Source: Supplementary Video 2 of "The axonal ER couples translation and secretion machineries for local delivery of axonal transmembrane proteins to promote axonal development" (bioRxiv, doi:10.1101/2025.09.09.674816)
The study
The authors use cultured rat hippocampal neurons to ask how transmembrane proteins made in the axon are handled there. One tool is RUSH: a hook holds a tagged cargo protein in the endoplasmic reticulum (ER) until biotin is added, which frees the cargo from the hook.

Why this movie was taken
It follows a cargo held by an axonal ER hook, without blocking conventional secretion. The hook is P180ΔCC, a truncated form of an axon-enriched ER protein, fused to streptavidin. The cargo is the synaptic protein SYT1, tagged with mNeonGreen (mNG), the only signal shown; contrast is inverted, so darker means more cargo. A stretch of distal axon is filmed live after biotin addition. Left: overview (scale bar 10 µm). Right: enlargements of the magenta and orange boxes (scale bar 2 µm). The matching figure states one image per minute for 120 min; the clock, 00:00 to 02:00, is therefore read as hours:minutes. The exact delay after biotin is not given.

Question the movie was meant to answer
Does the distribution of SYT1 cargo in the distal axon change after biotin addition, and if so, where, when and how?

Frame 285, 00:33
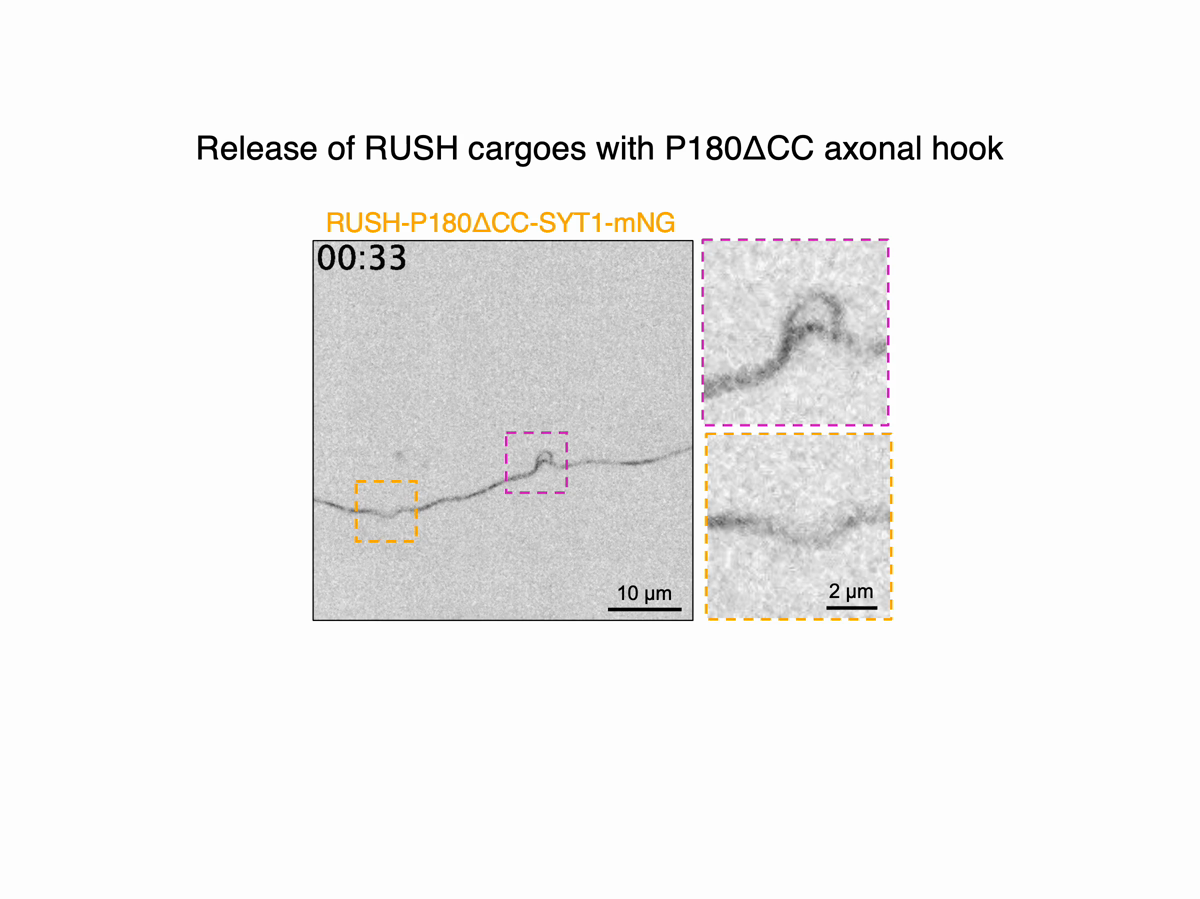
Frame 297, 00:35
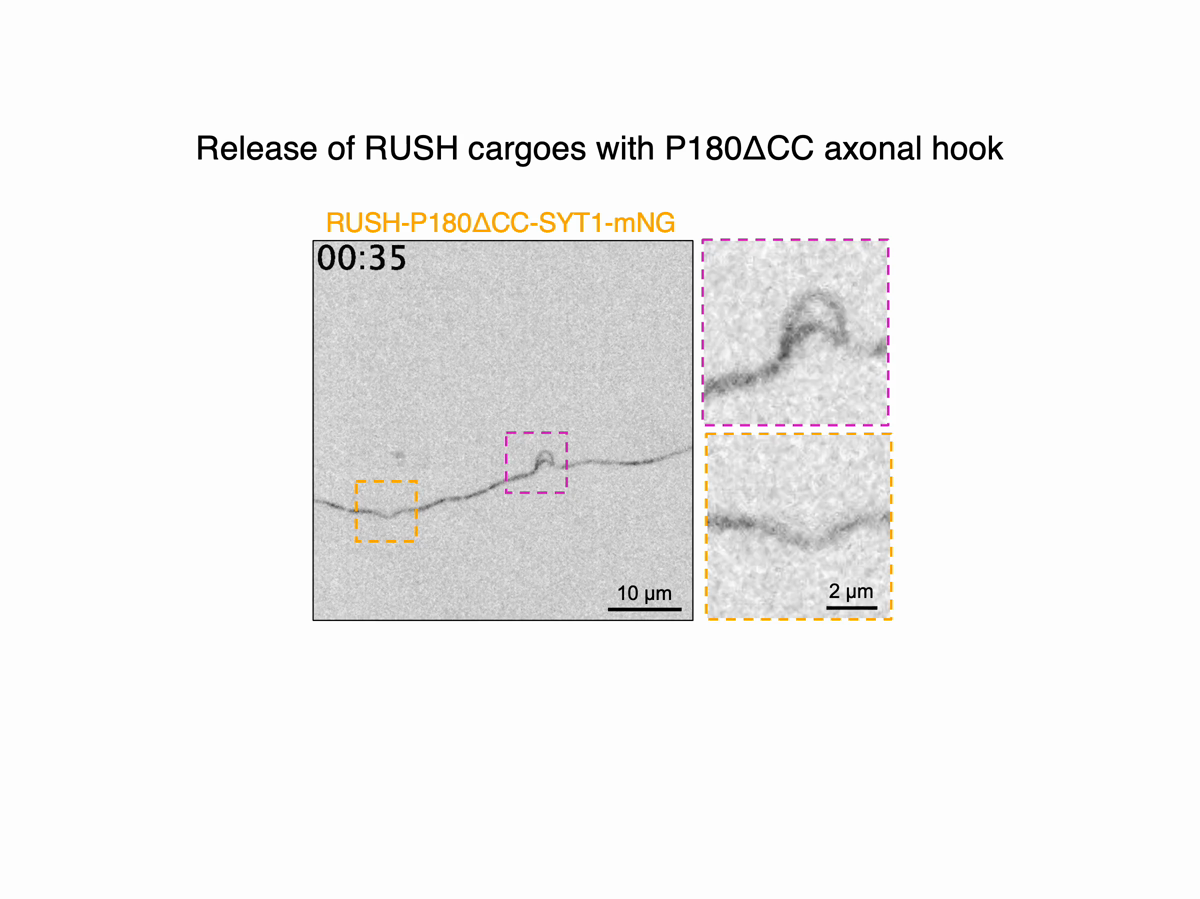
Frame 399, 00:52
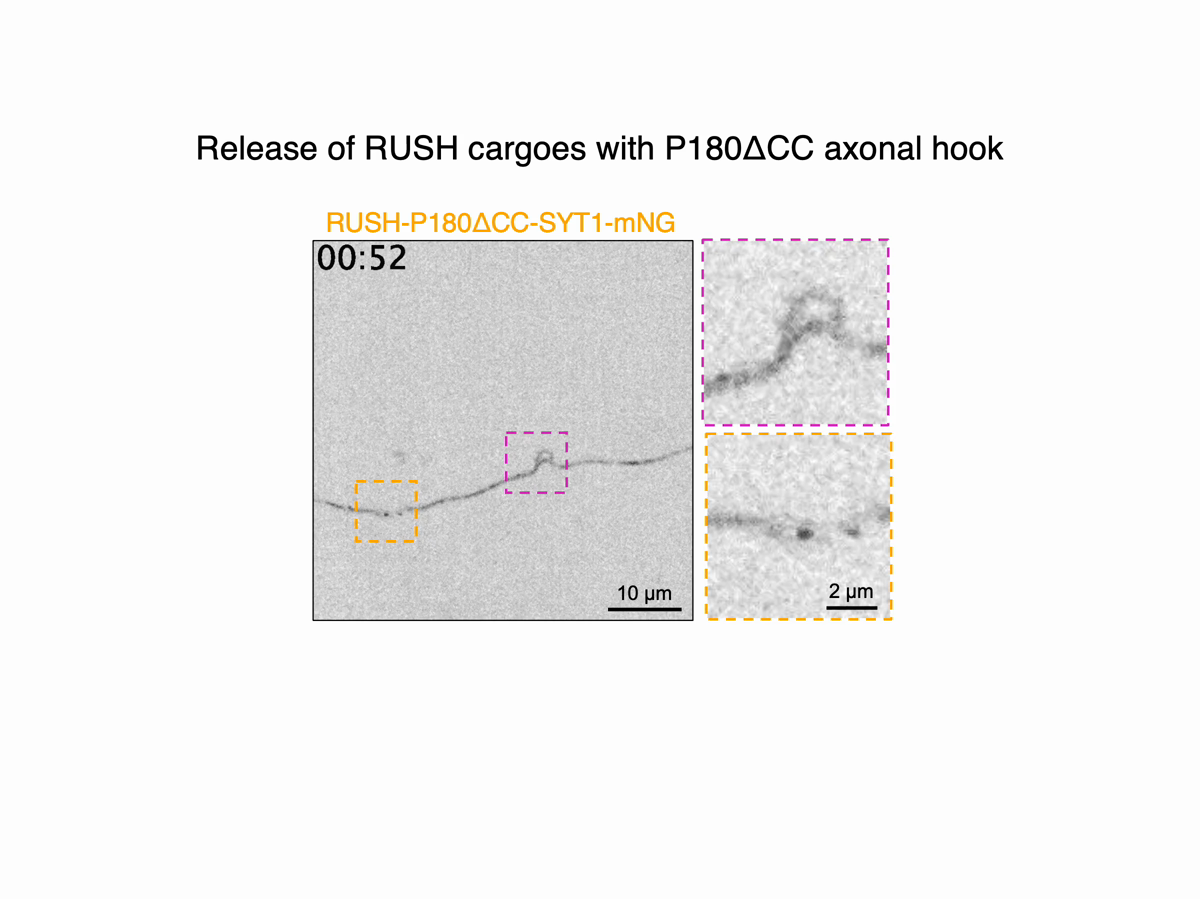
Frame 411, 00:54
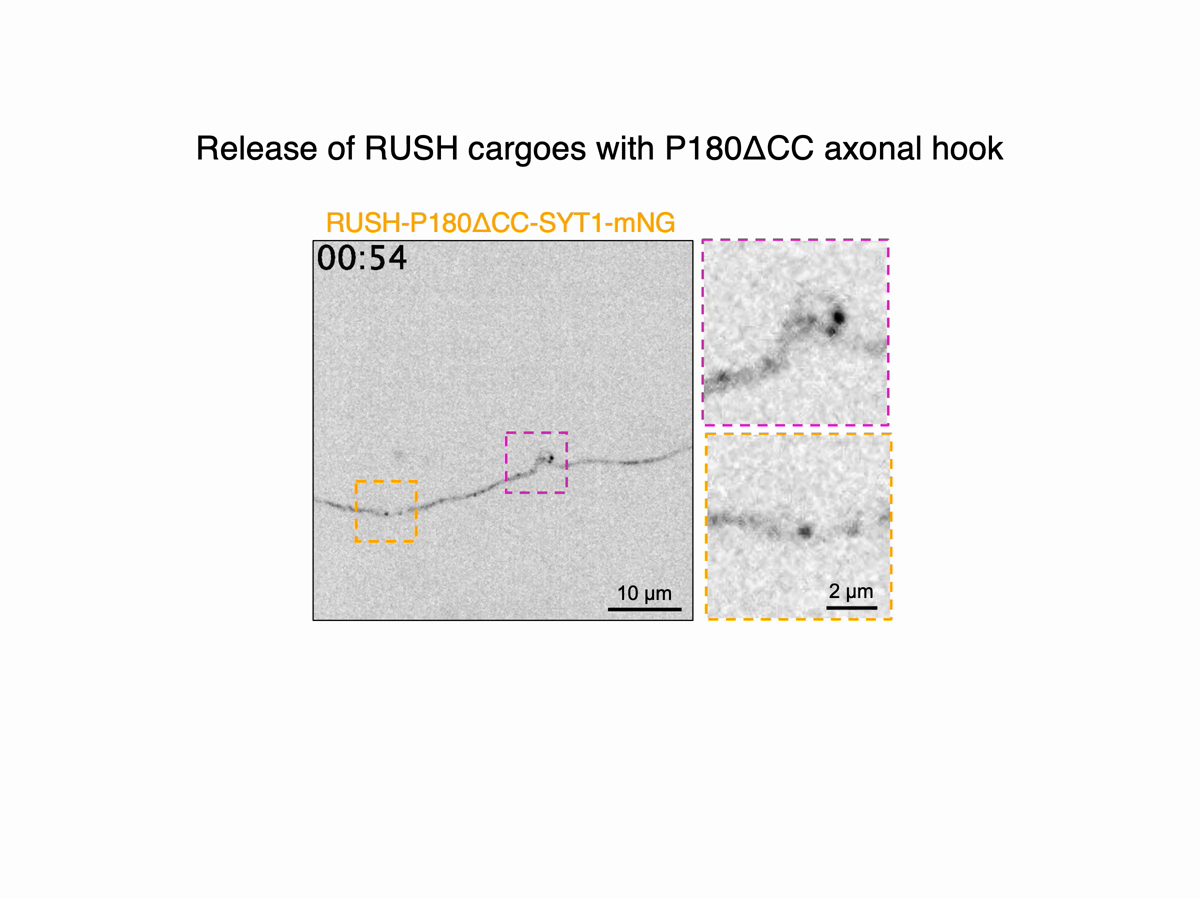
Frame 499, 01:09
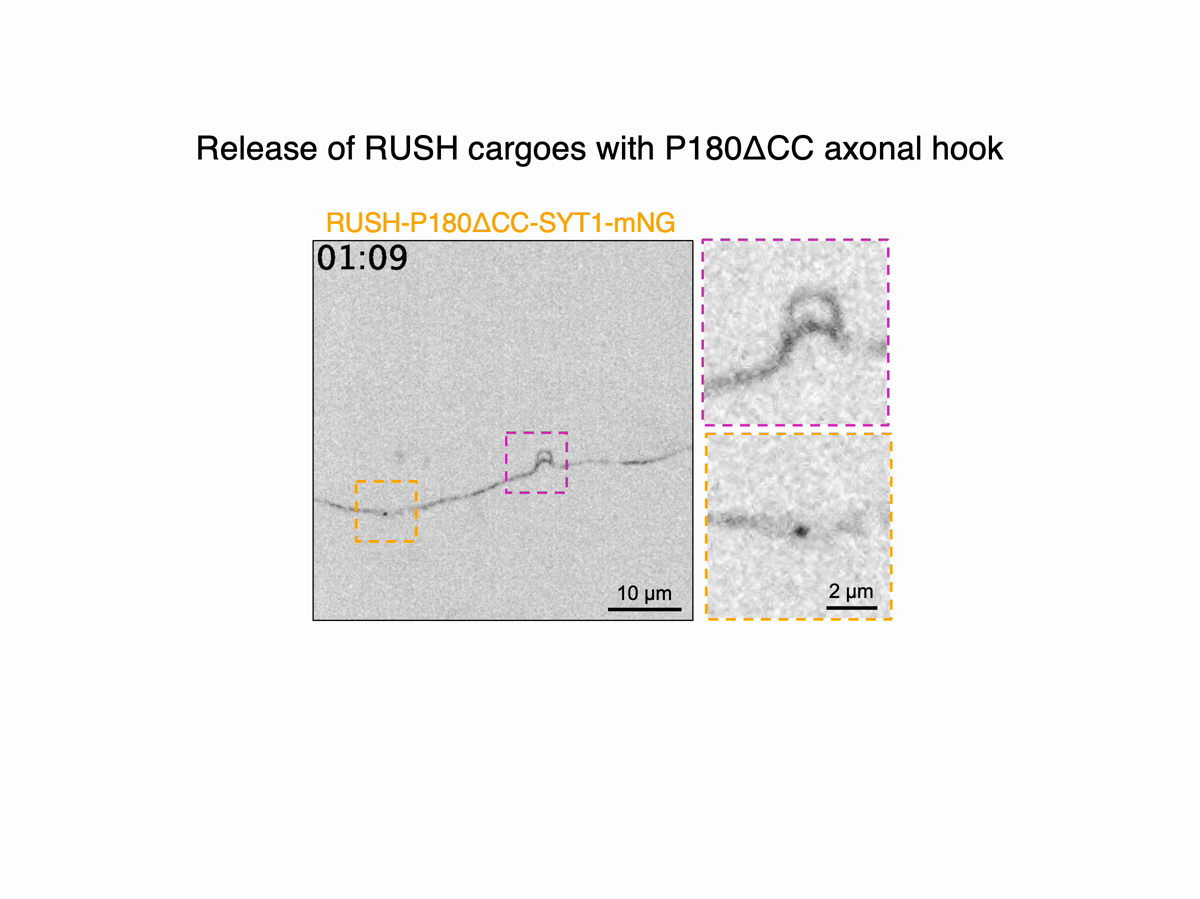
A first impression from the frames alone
SYT1 cargo breaks into spots at many fixed sites and then dissolves back into a continuous line. Seen: after about 45 min as a smooth line, cargo condenses into spots from 00:47 and spreads to the loop and beyond by 00:52-00:58. All spots except the bend's are gone by about 01:09, and the line and loop return. Inference: cargo that refills the same line was probably never lost from a continuous compartment, so this fits reversible ER fragmentation or constriction, or whole-neurite beading, better than committed export. A further guess, not in the notes: SYT1 placed in the ER may have cytosolic C2 domains that bind calcium and acidic lipids. A calcium rise could then pull the cargo reversibly into ER-plasma membrane contacts without breaking the ER. Established: reversible ER fission follows glutamate-receptor activation in hippocampal dendrites (PMC2668765).

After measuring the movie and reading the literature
Axonal cargo gathers into spots; one loop refills
In one filmed nerve fibre, a synaptic protein lying along a line gathered into nine spots within 12 minutes, eight of which later faded; in a loop where it could be measured, most of the lost spot signal was matched by signal returning to the line, but a second measured place did not refill and signal in the rest of the fibre fell, so return versus export is undecided.

First, what could not be tested. The movie has one channel: no ER, exit-site or surface marker, no photobleaching and no no-biotin axon. Compartment and cause are therefore untested. Two measurements also speak against a simple return: the bend did not refill, and whole-axon signal fell 12% while the spots faded.

What is seen: in this one axon, cargo lies as a smooth line until about 46 minutes. Nine spots then appear within 12 minutes along 41 µm; seven of the nine start at 51-56 minutes over 28 µm. Eight of nine fade by 68 minutes; the bend spot stays. The same detector finds none at 20-32 minutes, although three of the nine are weak. There is no lateral shift. Line width is steady in two of three segments but widens in the left one as the spots fade, so a small focus change is possible.

In the loop, the line empties in the minute the spots appear. As they fade, spot discs lose 40 units and the rest gains 33, with the box total down 3.4% and the old outline back. That supports return of cargo to the line. But the local line supplied only about 30% of the spots' gain, the larger box around the loop lost 6-10%, and signal outside the loop fell 13%. By 110-120 minutes whole-axon signal had risen again, so new supply, focus or illumination also play a part. The first reader's 'dissolves back into a continuous line' holds in one of the two boxed places.

The paper shows the loop in Fig. 2f as 'Fusion' and the bend as 'Stable', and says some vesicles 'became diffusive'. Spot gain and loss are thus reported; onset timing, line depletion and signal balance were not found in what I read. Fusion (30%) remains possible because the plasma membrane has the same outline, and the fall in axon signal fits it. Reversible redistribution in ER or a connected compartment (42%) fits the loop better. Fission, constriction and clustering cannot be separated, and the calcium-C2 idea is a guess.

Reversible ER fission is known in hippocampal dendrites and soma (PMC2668765), and reversible axonal beading in culture (PMC7886671). In the one comparable movie, Video 3, dense patches appear suddenly and move, but the line stays continuous by eye. The result is one axon and a caution, not a mechanism: a spot that fades need not have been exported. An ER marker filmed with a live surface label would decide.

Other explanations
1. Authors' reading, about 30%: budded vesicles, loop spots then fuse with the plasma membrane ('Fusion'), bend spot 'Stable'. For: cargo was released; surface delivery at 4 h in sister experiments (Fig. 2n); bend not refilled; whole-axon signal falls 12% as spots fade. Against: loop total nearly kept and its outline refills, whereas membrane cargo would be expected to spread (inference). The membrane has the same outline here, so it is not excluded.
2. Cargo-only gathering at exit sites or ER-plasma membrane contacts, then falling back: a variant inside the 42%. Exit sites sit stably on axonal ER; RUSH-SYT1 lies beside MAPPER in another setting (BFA). The calcium-C2 idea is untested, about 5%.
3. Whole-axon beading, about 11%. For: near-shared onset; reversible in cultured axons (half recovery over 20 min, PMC7886671). Against: no lateral shift. No outline channel; width change in 1 of 3 segments.
4. Spots leave and other cargo refills the loop, about 12%. For: 70% of spot gain is not local, whole-axon signal later rises to 284, one-minute sampling. Against: needs a close match in the loop.
5. Focus or illumination, about 5%. For: 8% dip at 46-52 min, left-segment widening. Against: it would not darken fixed spots while emptying the line between.

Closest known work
Nearest opened: source preprint 10.1101/2025.09.09.674816, same event as stills, read as budding and fusion. Nearest independent, passages opened: PMC2668765, reversible ER fission in hippocampal dendrites and soma after glutamate/NMDA, refusion in some cases by 20 min after MK-801; spontaneous fission then fusion mentioned as unpublished. Same: continuous line to spots to line. Differs: luminal marker and FRAP, strong stimulus, not distal axon. PMC7886671, passages opened: reversible axonal varicosities after mechanical stress; follows axon shape. PMC11338522, passages opened: axonal ER and P180; no such event in passages returned. PMC6628656, abstract only: transient ER fragmentation reduces cargo packaging. Left as new: the timing across nine sites and the loop's signal balance in one axon.

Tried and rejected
Claim of near-simultaneous onset over 41 µm: narrowed to 7 of 9 sites, 51-56 min, over 28 µm. Claim that cargo is conserved: holds in the loop box only; the whole axon loses 12%. Claim that line width never changes: 1 of 3 segments widens. Local line as sole spot source: 30% only. Arch brightness alone as refill measure: falls again at 95-105 min without a spot burst, so loop discs versus rest were used. Lateral drift and display rescaling: not supported. First Video 3 kymograph caught box borders and was discarded; in a check its numeric spread values are ignored for the same reason.

